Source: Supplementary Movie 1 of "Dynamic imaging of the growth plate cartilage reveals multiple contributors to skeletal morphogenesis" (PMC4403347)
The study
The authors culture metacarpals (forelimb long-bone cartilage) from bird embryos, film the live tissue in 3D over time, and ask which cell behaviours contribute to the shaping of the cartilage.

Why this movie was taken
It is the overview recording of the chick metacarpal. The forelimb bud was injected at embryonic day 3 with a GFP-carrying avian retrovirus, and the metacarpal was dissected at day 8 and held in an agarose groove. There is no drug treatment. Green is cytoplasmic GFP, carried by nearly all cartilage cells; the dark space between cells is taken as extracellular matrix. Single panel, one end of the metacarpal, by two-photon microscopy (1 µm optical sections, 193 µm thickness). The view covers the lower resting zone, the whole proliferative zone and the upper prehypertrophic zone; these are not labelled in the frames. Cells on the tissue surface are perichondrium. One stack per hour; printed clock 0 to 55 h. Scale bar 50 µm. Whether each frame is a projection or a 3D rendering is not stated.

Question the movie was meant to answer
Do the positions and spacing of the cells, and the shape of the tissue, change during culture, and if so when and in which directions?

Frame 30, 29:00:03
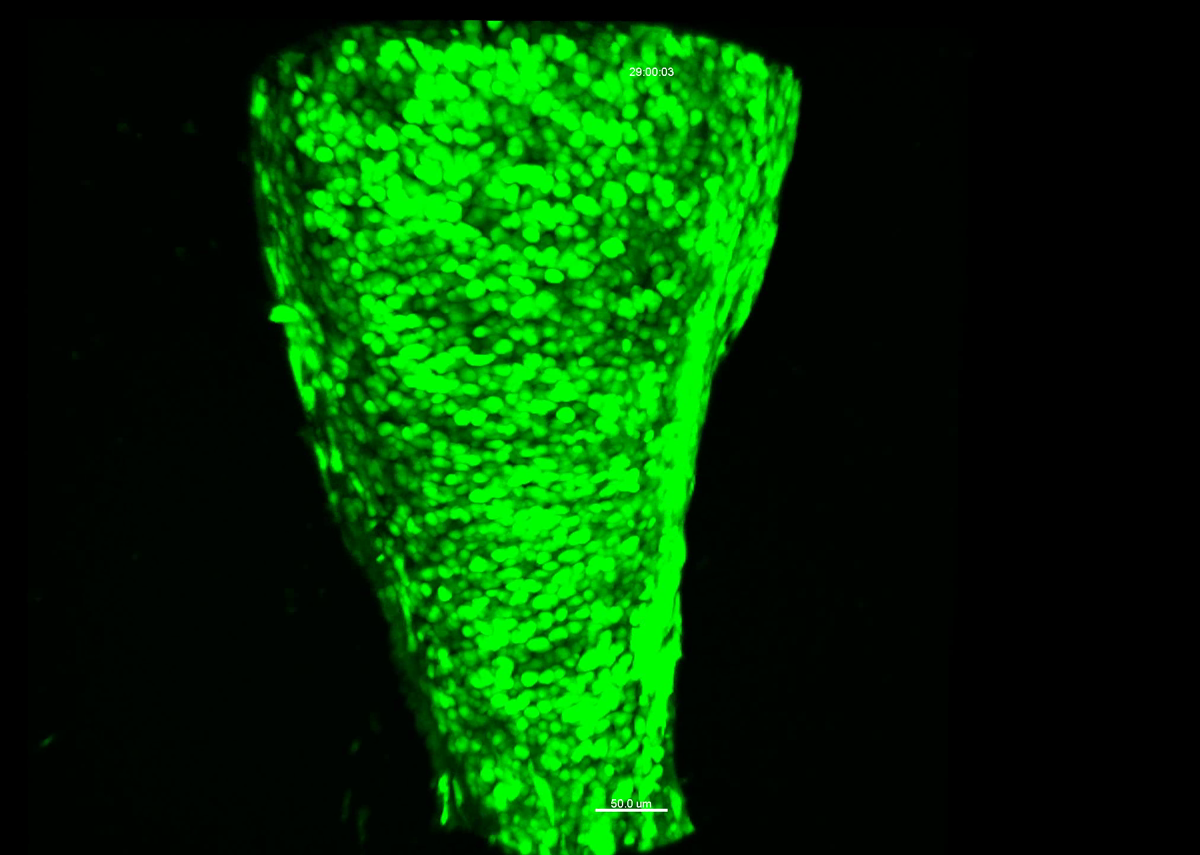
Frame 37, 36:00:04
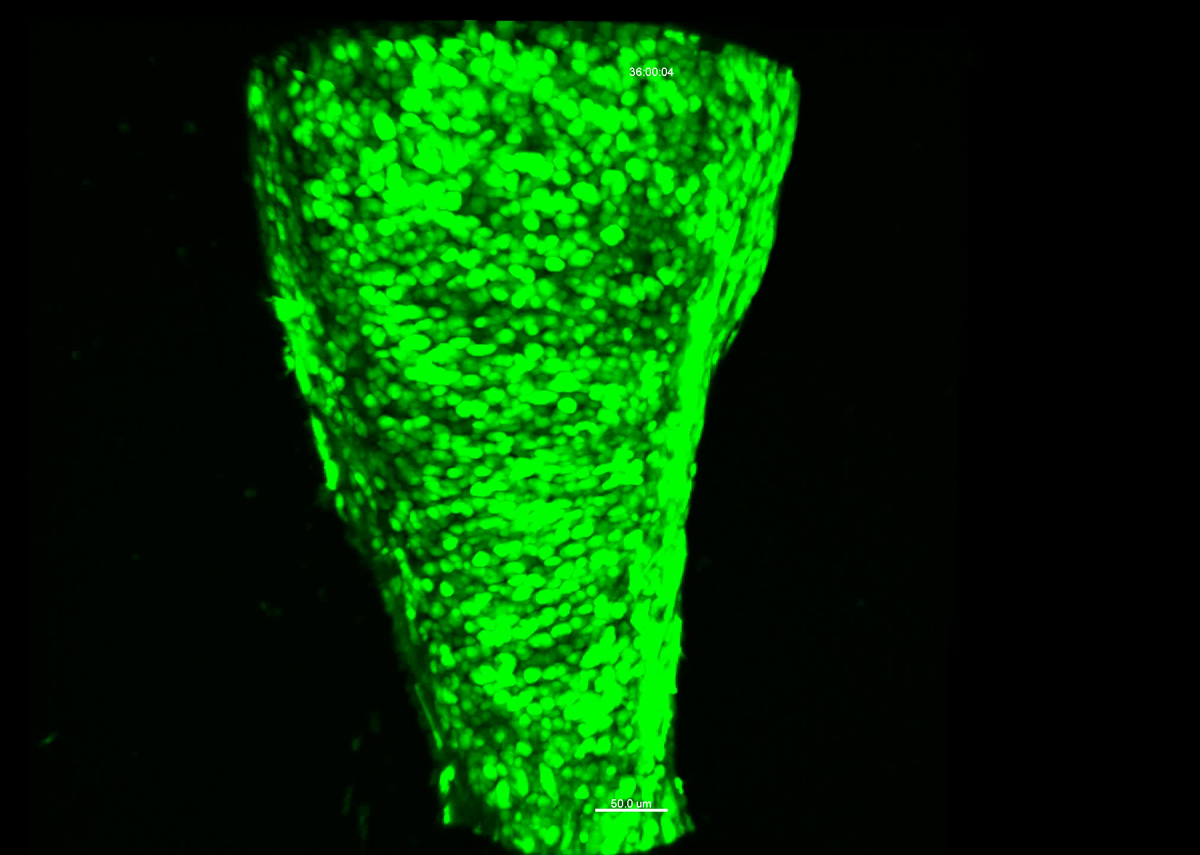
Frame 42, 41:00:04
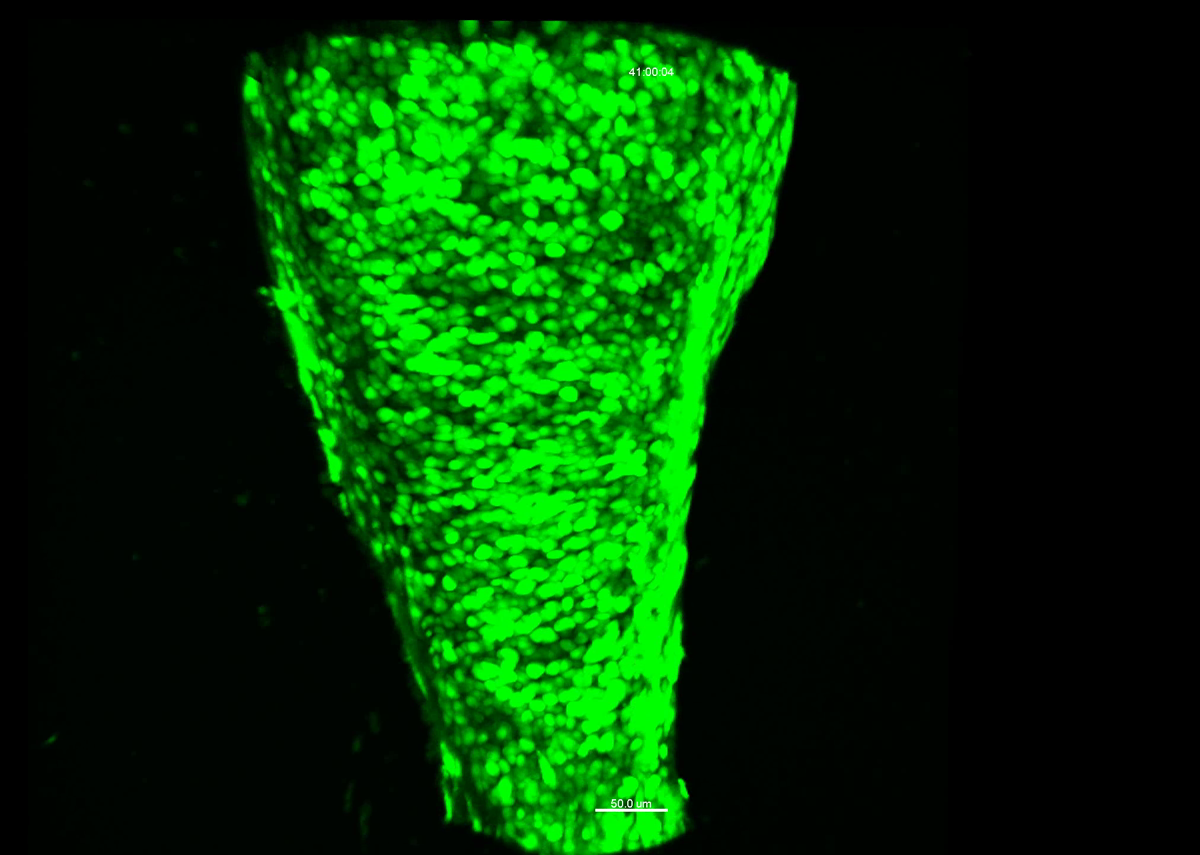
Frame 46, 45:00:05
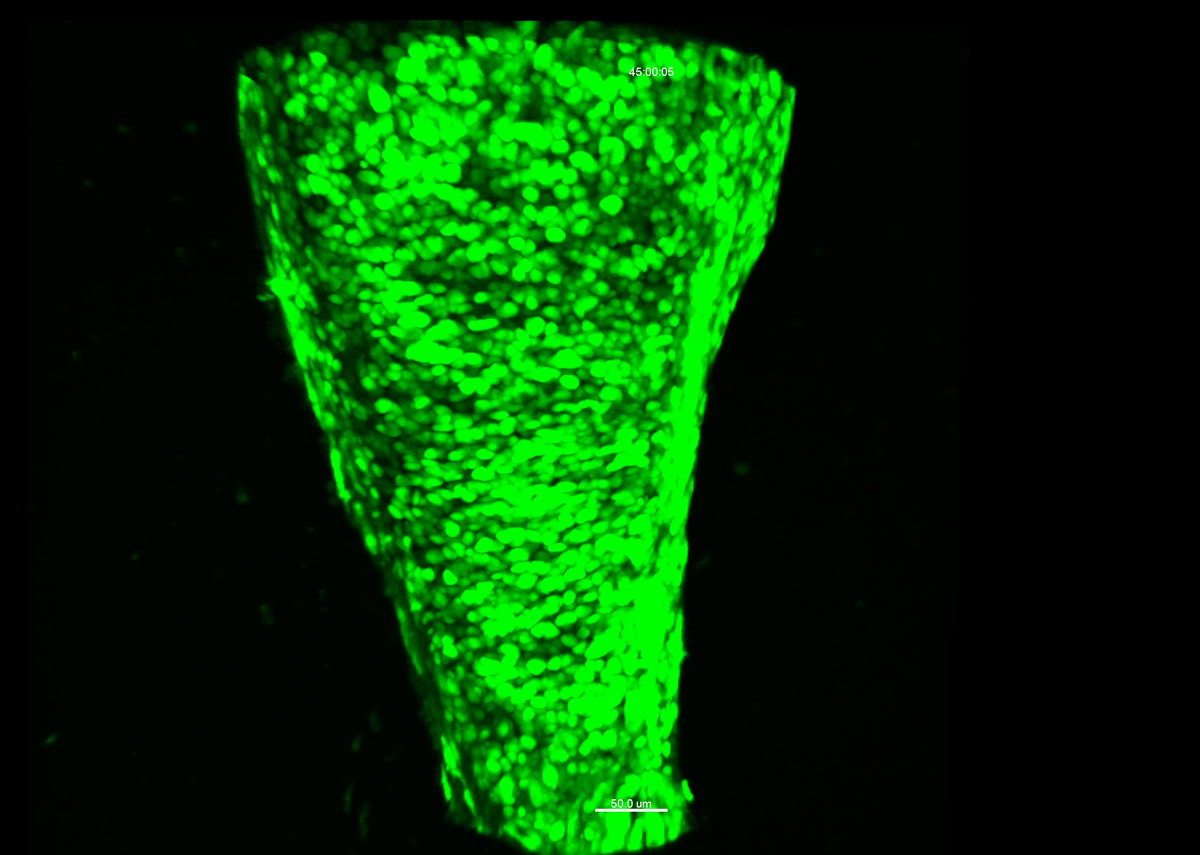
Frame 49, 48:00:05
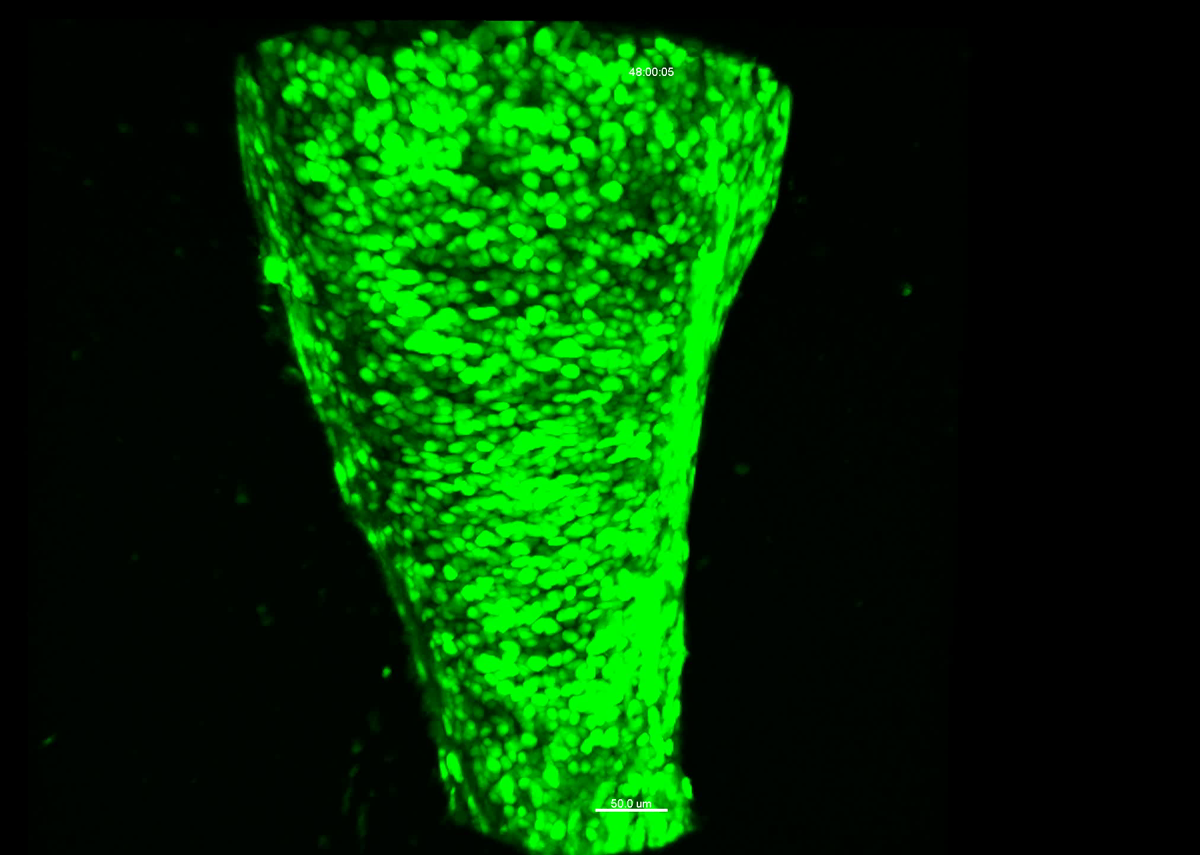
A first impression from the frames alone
A transverse row of flattened cells seems to break up into a compact wedge plus an axially offset cell. Seen: a bent bright band lying across the axis persists for about a day, then gathers into a V-shaped and later wedge-shaped cluster, while a bright elongated cell at its inner end separates and comes to lie nearer the broad end. The notes stress that clusters keep their shapes; this one does not. Established: proliferative chondrocyte sisters can pivot from side-by-side into axial stacks. Inference: this could be local stacking or shear within a clone, a small rearrangement that lengthens tissue without large-scale intercalation. Overlap in depth is the main alternative.

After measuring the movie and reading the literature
Cell row "breaks" because a bright cell vanishes
In a flattened view of growing chick cartilage, one bright row of cells seems to split and rearrange, but this one case is mostly explained by cells at different depths overlapping, one linking cell going dark within an hour, and the general lengthening of the tissue.

The tests that would settle this, 3D depth and lineage of each cell, cannot be run without the z-stacks. What follows concerns one cluster in one explant.

The reader saw a transverse band of flattened chondrocytes break into a wedge and an offset cell, and suggested stacking or shear in a clone. The outline does change, and elongated cell F ends up alone nearer the broad end. But the cells do not gather: arm D and body C move apart.

Three ordinary things account for most of it. First, the view merges depth and the bright cells are saturated. In a depth section of the same specimen (Supplementary Movie 2), the body is a row of separate cells and still a row at frame 56. A, C and D are bright there; F and linking cell E are dim, though saturated in the main movie. The "row" therefore probably joined cells at different depths.

Second, F appears to detach because E goes dark between frames 42 and 43, from 253 to 57. More blobs fade at this step than at 13 others compared, so an imaging change is not excluded, though local image correlation is normal.

Third, the tissue lengthens. Local stretch is 1.18 axially and 1.08 laterally. The F-C separation exceeds it by 6.1 px, an excess matched by 15% of 120 similar surrounding pairs; for D-C it is 40% of 395.

Against this reading, the row tilts about twice as much as the local gradient predicts, and below C3 a second cell resolves whose axial gap grows 9 to 13 px by frame 56. One small stacking event is therefore possible, but it is not the offset cell reported.

The source plots the uniform spreading and rare rearrangement, and pivoting in chick metacarpal was later shown live (PMC5634781), so nothing new remains in the rearrangement claim.

The by-product is the sudden loss of single cells: 7 of 8 main-movie events in a check and 5 of the 7 largest in the section look like it, with two losses matching in both movies. Two section cells were unsaturated and steady before dropping. The other 25 main-movie events viewed are mixed. Both movies are of one specimen. That the cells die is inference; light damage or leaving the imaged depth is untested. The paper's only death data I found are one caspase blot.

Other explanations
1. Sister-cell pivot or stacking (about 12%). For: the C3 pair just described; known in this tissue; one pair in the source's Suppl. Fig. 4a passes 40 degrees. Against, for the cluster: the row persists and F is not in the section with C, D and A. The C3 pair is not the offset cell the reader described; the lower cell is already faintly visible earlier, so brightening or depth overlap may explain it. Lineage untested.
2. Local shear beyond tissue average (about 8%). For: F-C excess 6.1 px. Against: 15% of similar surrounding pairs do as much.
3. E slid behind D. Against: one-frame loss to below surrounding level, D barely moved.
4. Imaging or rendering step at frame 43. For: 9 fading blobs at 42-43, the most of 14 steps compared; 4 of 34 down events and 5 of 15 up events fall at 42-44; frame difference rises 6.2 to 7.7; the lowest single local correlation, 0.63, is at this step. Against: median local correlation there is 0.987, the highest of nine; mean brightness 168.4 to 167.9; neighbours unchanged.
5. Cause of E's loss: untested. Rupture or death, spontaneous or light-induced, about 55%; exit from imaged or rendered depth about 25%; other about 20%. Whichever is true, E's loss explains why F appears detached.

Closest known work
Nearest: PMC5634781 (opened, selected passages): live chick metacarpal, sister cells pivot into stacks and some intercalate; same tissue and the reader's mechanism, shown with nuclear plus cytoplasmic labels. Our row is not shown to do this. Nothing is left as new in the rearrangement claim.
PMC4403347 (source, opened): uniform spreading, rare rearrangement.
PMC11509684 (opened, passages): fixed mouse embryo clones mostly form clusters across the bone axis with incomplete rotation; consistent with a persistent transverse row.
PMC10444880 (opened, passages): live mouse fibula rotation; death by TUNEL in fixed tissue.
PMC6037772 (abstract only): live mouse ulna growth.
Two searches for sudden cell loss or death in live cartilage gave no match; not exhaustive.

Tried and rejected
Exposure change or repeated frames: only slow changes. Tracking E through its loss jumped onto D (confidence 0.6), so E was followed by F and by surrounding tissue. First main-to-section registration failed early; local registration replaced it. The statement that large down steps outnumber ups holds in the main movie only; in the section, ups outnumber downs because of the flank. The earlier wording that neighbours are always intact was dropped: one partner cell also vanished. C2-C3 rotation is not claimed because methods disagree.

